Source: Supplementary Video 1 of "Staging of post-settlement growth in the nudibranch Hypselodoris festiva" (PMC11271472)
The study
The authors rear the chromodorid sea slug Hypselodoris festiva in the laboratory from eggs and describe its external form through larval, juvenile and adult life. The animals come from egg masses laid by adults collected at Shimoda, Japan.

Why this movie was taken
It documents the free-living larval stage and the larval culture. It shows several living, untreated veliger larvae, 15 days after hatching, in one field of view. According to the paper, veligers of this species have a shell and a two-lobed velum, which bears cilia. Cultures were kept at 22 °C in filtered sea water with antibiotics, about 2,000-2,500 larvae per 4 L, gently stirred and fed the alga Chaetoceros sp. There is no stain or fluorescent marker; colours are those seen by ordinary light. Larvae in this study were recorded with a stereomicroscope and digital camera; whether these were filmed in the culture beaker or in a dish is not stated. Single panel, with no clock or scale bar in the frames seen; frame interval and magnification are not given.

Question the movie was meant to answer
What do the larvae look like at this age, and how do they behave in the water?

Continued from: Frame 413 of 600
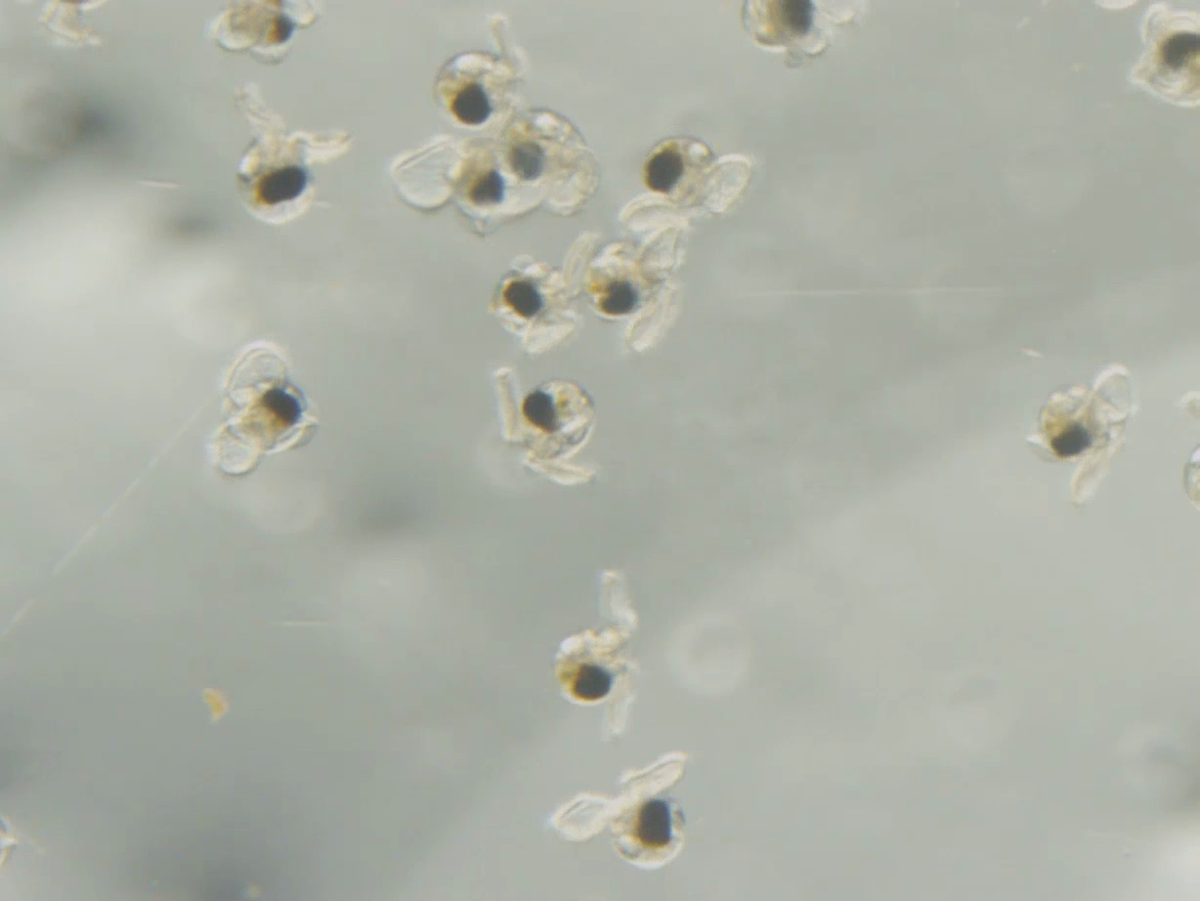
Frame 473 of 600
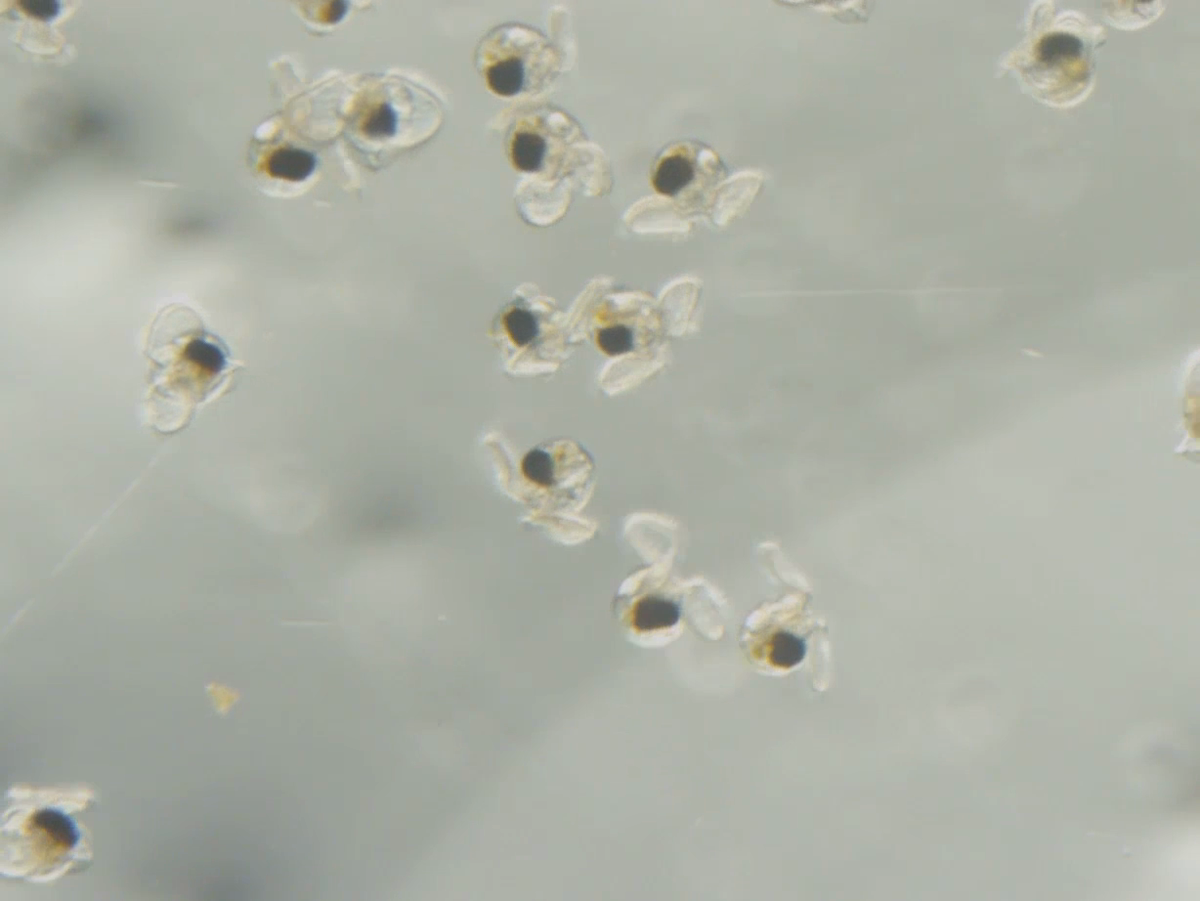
The veligers part and meet again under their own velar thrust. The bottom larva gives the clearest case of steering: its lobes rotate together, its path bends with them, and it passes its neighbour, which moves off toward its own velum side. Shell and both lobes turn as a unit, favouring whole-body steering, perhaps by unequal ciliary beat. The free clump barely shifts.

In the central group, the overlapping larva leaves sideways and its neighbour's pale mass promptly turns dark, strongly supporting viewing through tissue. The departing larva now shows a clear disc on each side and travels along the line joining them, so this is another exception to velum-first travel, perhaps driven by tilted or unequal thrust.

It then reaches the upper left larva, whose near lobe swings from slightly raised to pointing down, while its shell and other lobe change little. The swing begins as the two meet in projection, so contact or ciliary flow may deflect the lobe, though velar muscles could also re-angle it. Neither withdraws.

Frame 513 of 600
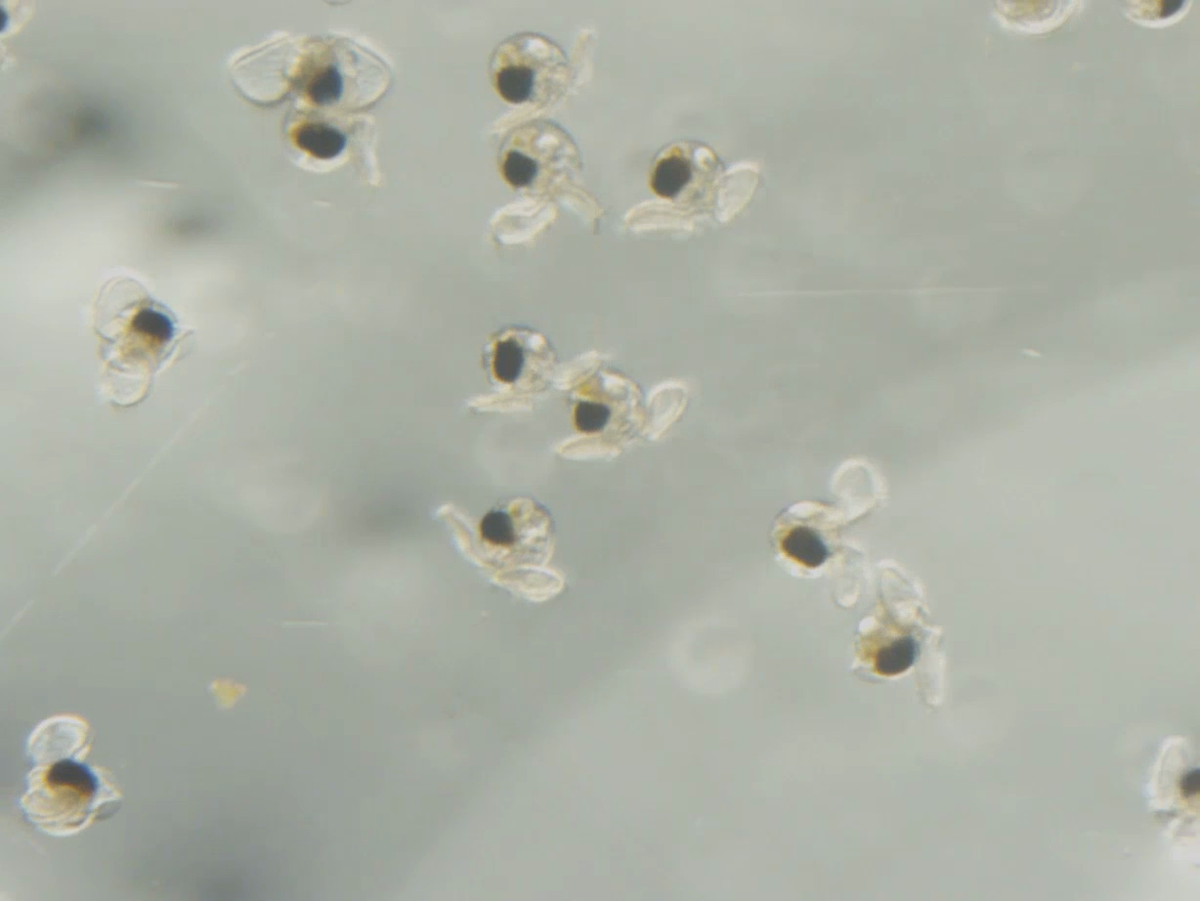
Whole-body turning again redirects velar thrust. The lower central veliger first swims obliquely between its two spread lobes. As lobes and dark mass rotate clockwise together, its path flattens to nearly straight sideways, in the new facing. Its neighbour swims broadly toward its own velum, and their lobes nearly meet without either withdrawing. Meanwhile two larvae in the central group head the opposite way, one clearly lobes first, and the free clump scarcely moves, so a shared current cannot explain the divergence.

The left member of the central pair also turns as one unit. Its lobe overlies the descending larva, so contact or ciliary flow may be pulling it round, though self-steering would look the same.

The upper left pair still overlaps, with the deflected lobe pointing down, so whether contact holds it there remains untested. In the corner larva, an edge-on blade opens late into a disc while a pointed flap, probably the foot, appears, as rolling would produce.

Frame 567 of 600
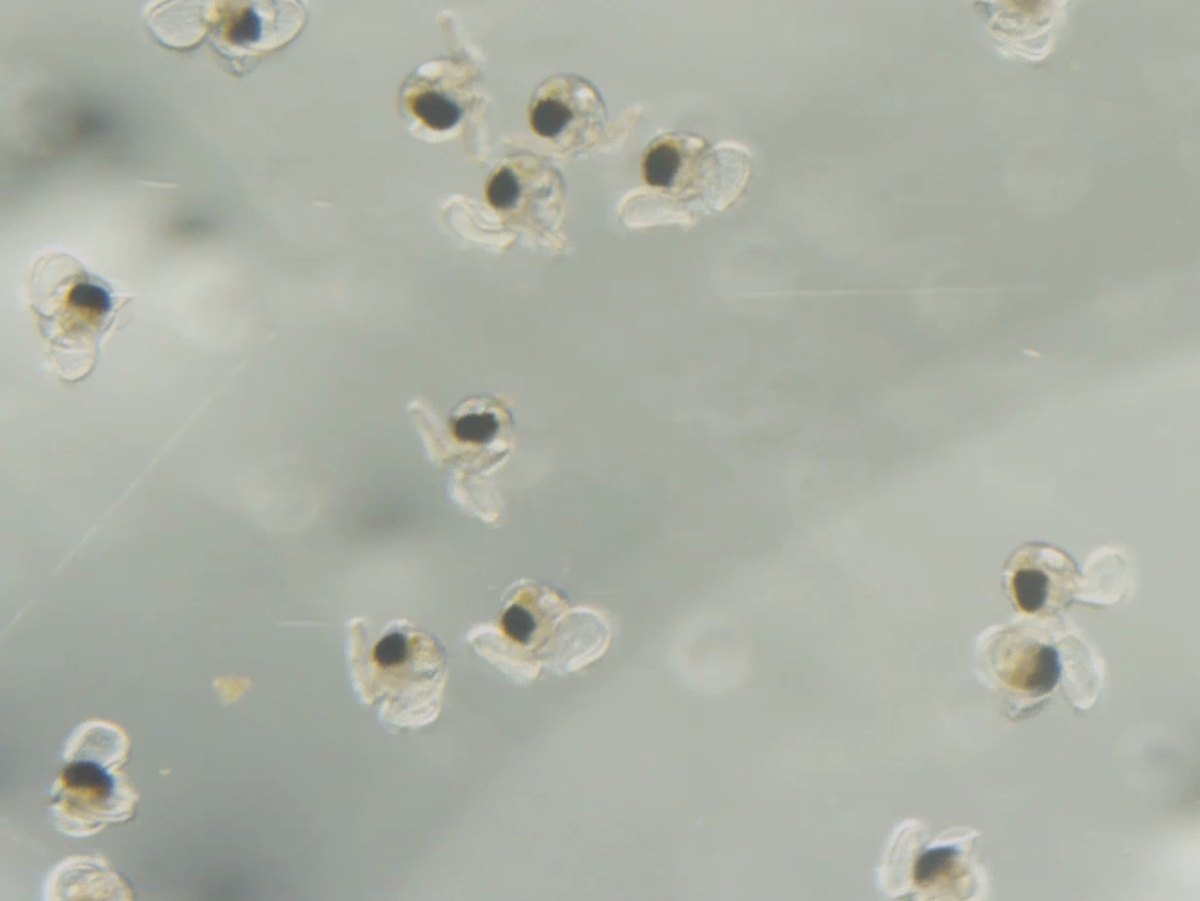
Whole-body steering continues, and two earlier contact questions now get a test. As the central pair parts, its left member keeps turning clockwise, with dark mass and both lobes rotating together. The turn continues after the neighbour's lobe is clear, and the path bends from descent to sideways travel in the new facing. Self-steering by unequal ciliary thrust is therefore more likely than being pulled round, though residual flow remains possible.

The upper left pair also separates. The lower larva's lobe still points down with no neighbour touching it, so contact is not holding it there. With its other lobe now visible pointing up, that larva swims toward its velum side to join the group.

At lower right, one larva rolls until its foot-like flap appears and the dark mass lies to one side of golden viscera, suggesting the two are partly distinct structures. The lower central larvae both descend toward their lobes while the free clump barely moves. No full withdrawal is visible.

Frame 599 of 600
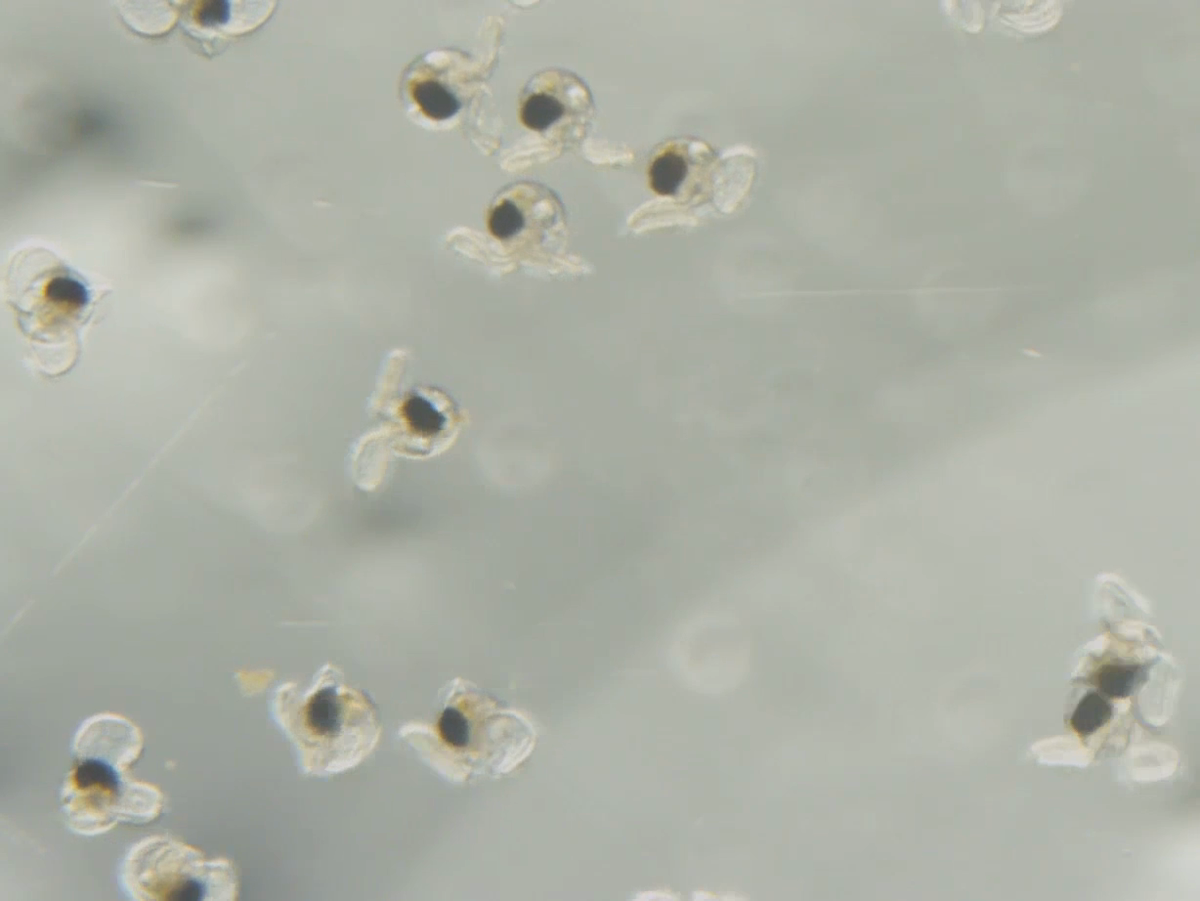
The swimming velum again shows its probable effect on the surrounding water. The left lower central larva advances until one lobe nearly meets the golden clump, which moves about a third of a shell width toward it, fastest at the end, while a smaller particle nearby scarcely shifts. When a larva passed it earlier, the clump was carried backward; here it is drawn toward the nearing lobe. Inflow drawn by velar cilia would explain this local acceleration, though contact or mucus at the last moment is possible; no capture is visible. The larva also rolls, bringing out a pointed flap, probably the foot.

The central larva keeps turning clockwise long after its neighbour left and swims sideways behind its lobes, which strengthens self-steering over residual flow. At lower right, two larvae merge into one dark outline and then show two masses again, one sharp above a pair of leading lobes. This fits another crossing, although occlusion hides which is which.

Neither withdraws. Across the movie these 15-day veligers mostly stay extended and swim velum-first, turning as whole bodies; the one clear exception was a partial velar withdrawal that soon reversed. The cilia themselves remain unresolved.

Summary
Each *Hypselodoris festiva* veliger is a shelled body pulled through the water by its two-lobed velum. In veligers generally, cilia on the lobe rims drive swimming and help collect algae; here the cilia were unresolved, so their beating is inferred from motion. Most travellers moved lobes first, the fastest about one shell width every 30 frames. Neighbours took different courses while a free golden clump drifted less than one shell width (frames 35-567), which argues against one shared current. Some larvae hardly travelled, and several slid sideways, so extended lobes did not predict speed.

Larvae repeatedly crossed and separated (frames 73-131 and 279-315) without full withdrawal. One partly withdrew its velum within a single picture step (frames 209-212), as its lobe tip and shell met neighbours' lobes in projection, and spread it again by about frame 274. From 355 to 599 several paths bent as shell and lobes turned together, suggesting steering by unequal thrust. The clump shifted locally when lobes came beside it, rearward at 319-350 and toward the lobe at 580-599, probably in ciliary flow. Real times cannot be given: the frame interval is unknown, and each picture is held for about three to four frames.

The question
The movie answers partly. At 15 days the larvae have a rounded transparent shell, two broad clear lobes, golden viscera and one compact dark mass, probably the digestive gland. A pointed flap, probably the foot, shows in some views (frames 1, 111, 213). They mostly swim lobes first, turn as whole bodies, sometimes stay nearly in place and usually remain extended through close encounters (frames 97, 161-187, 513-599), though the velum can fold quickly (frame 212). Growth, absolute size and speed, and true swimming direction cannot be judged, with no scale, clock, comparison age or known orientation to gravity. Feeding is not demonstrated: neither beating cilia nor capture is visible. Some slow larvae may be touching a surface.

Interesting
First, most close passes triggered no withdrawal (frames 97-187, 473-567), but one larva folded velum and foot-like flap together just as neighbours' lobes reached it (frames 209-212), then recovered slowly. I am confident of the contraction, because shell and viscera kept their view, but not of its trigger. Larvae may have a high mechanical threshold with a graded retractor response, which would limit lost swimming and feeding in crowded culture. Filming from two sides and touching single lobes with a fine probe would test this.

Second, whole-body turns preceded or accompanied bent paths, and one continued after its neighbour left (frames 355-599). Steering by unequal thrust from the two lobes is likely. It need not mean unequal beating: in *Crepidula* veligers, speed correlated with visible velar area and velum-shell separation, not with ciliary beat frequency (PMC3867405), so re-angled lobes are a strong alternative. High-speed cilia imaging with tracer beads would separate these, and would also test whether ciliary flow moved the clump.

Third, the dark mass appears partly distinct from the golden viscera (frame 567). The authors label the single compact pigmented mass in a metamorphosing larva as digestive gland (Supplementary Video 2), so that is the likelier identity; a pigmented mantle organ at this age is not excluded. Comparing starved and fed siblings, with histology or electron microscopy, would test this: food-derived colour should fade with starvation, whereas a mantle organ's pigment should largely persist.

